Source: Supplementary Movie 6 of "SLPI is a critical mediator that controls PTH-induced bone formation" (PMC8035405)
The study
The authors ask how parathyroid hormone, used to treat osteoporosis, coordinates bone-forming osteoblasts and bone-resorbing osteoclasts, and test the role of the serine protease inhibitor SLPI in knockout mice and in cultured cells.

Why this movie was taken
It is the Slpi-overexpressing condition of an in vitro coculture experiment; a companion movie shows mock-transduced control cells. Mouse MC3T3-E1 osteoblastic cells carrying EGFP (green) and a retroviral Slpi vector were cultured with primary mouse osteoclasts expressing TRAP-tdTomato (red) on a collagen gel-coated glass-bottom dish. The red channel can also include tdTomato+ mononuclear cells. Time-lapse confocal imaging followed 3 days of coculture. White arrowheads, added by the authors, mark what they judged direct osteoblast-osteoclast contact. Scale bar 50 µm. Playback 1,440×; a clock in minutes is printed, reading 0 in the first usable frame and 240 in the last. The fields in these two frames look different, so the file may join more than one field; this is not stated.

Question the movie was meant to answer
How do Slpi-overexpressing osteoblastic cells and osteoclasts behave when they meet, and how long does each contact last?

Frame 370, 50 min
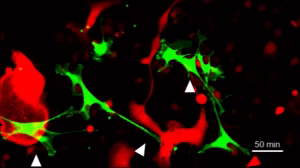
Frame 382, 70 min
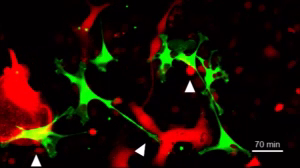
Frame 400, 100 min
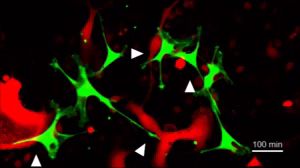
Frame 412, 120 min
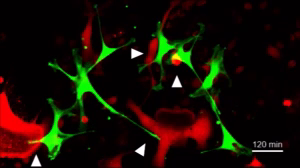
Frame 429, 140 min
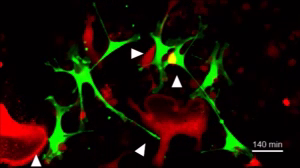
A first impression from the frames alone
TRAP-positive cell carries away EGFP spots after its osteoblast tears free, suggesting transfer of osteoblast material. Seen: when this contact fails (40-50 min), one or two discrete EGFP spots stay on the TRAP-positive cell. They shift roughly 20-30 µm with that cell over the next hour or more, while a nearby background speck moves only a few µm. The notes called them torn remnants but did not follow them. Inference: detachment may leave osteoblast membrane or cytoplasm on, or in, the osteoclast-lineage partner (trogocytosis-like transfer). If so, even a short contact could leave a lasting molecular trace, and contact duration would be an incomplete measure of communication.

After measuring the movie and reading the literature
Bone-resorbing lineage cell carries green osteoblast-like specks
In 1 of 10 filmed separations, two green beads stayed where an osteoblast pulled away, and one moved about 36 µm with its TRAP-reporter-positive partner; because similar beads already sat on other osteoclasts or loose in the dish, transfer caused by the contact is not shown.

The tests that would show transfer cannot be run on this file: no z-sections, no membrane or endosome marker, no osteoblast-free control. The timing test that could be run went against one of the two beads. What remains is one event in one cell, 1 of 10 usable separations.

An osteoblast in the second Slpi field draws its tail off an elongated TRAP-reporter cell. At 40 min the tail still reaches it; at 50 min the osteoblast is free and two green beads remain. The line between the right bead and the osteoblast is black. Over 90 min the right bead goes 36 µm while the red cell's centroid goes 35 µm, keeping its place at the cell's lower end. The left bead follows loosely, 21 µm with weak step agreement, and dims. After the cell contracts at 150 min the bright bead is lost; a dimmer bead sits on the cell's edge to about 210-220 min, but which one is not known. Carriage of the right bead is seen.

Where the beads came from is not. The left bead was already a separate round body beside the osteoblast at 30 min. Beads of the same look lie loose in all four fields. From 0 min one rides in or on the large left osteoclast for 80 min, and another is on a red round cell soon after. Green material therefore gets onto osteoclast-lineage cells here without a filmed release. None of nine other releases, four Slpi and five mock, left a bead; planted beads at 30-85% of osteoblast brightness were found in nearly every trial, though fainter ones would be missed in the Slpi fields. Only the right bead fits a torn tail tip, at slightly under even odds, with debris already there almost as likely. Biting, sticking and uptake cannot be separated. No difference between Slpi and mock is claimed.

The source paper measures contact duration and downstream activity (Fig. 3; Supplementary Figs 7, 8, 9) and says nothing of retained EGFP, though Fig. 3c shows a green speck on a red cell. The nearest known work shows zebrafish osteoclasts engulfing osteoblast vesicles live, and stromal migrasomes being taken up by leukaemic cells is similar in form. What is left as new is a single mouse coculture example timed to a release. The proposal that short contacts leave a lasting molecular trace is untested.

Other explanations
1. Debris or a shed vesicle already at the site, uncovered and dragged. For: left bead apart at 30 min; loose and osteoclast-borne beads early in the movie, including at 0 min. Against: right bead coincides with the tail tip. About 0.4 for the right bead, 0.7 for the left.
2. Ordinary retraction-fibre residue or a migrasome-like body: one possible form of the torn-tip reading, with no marker or resolution to name it.
3. Autofluorescent or non-cell particle: beads are mostly green, but no osteoblast-free control exists; about 0.1.
4. Tether too dim for compressed 8-bit video: straight line is black at 50-70 min; about 0.05.
5. Stage drift, fixed substrate speck or repeated frames: rejected, since neighbouring beads do not share the motion; under 0.03.
6. Trogocytosis, i.e. active biting: passive tearing fits as well and nothing separates them; about 0.1.

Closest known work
Nearest: PMC7181839 (opened), zebrafish: trap:GFP osteoclasts interact with osterix:mCherry osteoblasts, obtain mCherry particles and engulf them in live imaging, backed by transplantation and flow cytometry. Same: osteoclast-lineage cell acquires and moves with osteoblast particles. Left as new: only a mouse coculture example timed to one contact release, with uptake unproven.
PMC9926842 (opened): mesenchymal stromal cells leave migrasomes on retraction fibres; migrating leukaemic KG-1a cells take them up, CD34+ cells did not. Same form, other cells.
PMC8873258 (opened): mouse osteoblasts release and recapture small and large vesicles; passages read show uptake by osteoblasts.
PMC5775424 (opened): direct osteoblast-osteoclast contact in vivo; passages returned for my words contain nothing on fragment transfer.
PMC7956485 (abstract only): review of trogocytosis including non-immune cells.
Searching 'osteoclast trogocytosis' gave no osteoclast paper, titles and abstracts of open papers only.

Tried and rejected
Drift and held frames as cause: rejected. Bleaching as cause of left-bead dimming: static beads constant; focus change or other causes remain open. First tracker merged the two beads from 100 min, replaced; its positions after 140 min jump to another osteoblast and are not used. A check printout was cut at its end; recount of beads on red completed in a check. On-red beads averaged 2.32 per sample in Slpi field 2, 0.08, 0 and 0 in the others, but some in field 2 predate any release or sit beside osteoblast tips. Off-red counts (5-14 per sample) include osteoblast process tips and are not used as bead density. Enrichment of beads on red cells and Slpi-versus-mock rate: abandoned (one field, few cells, different red area).

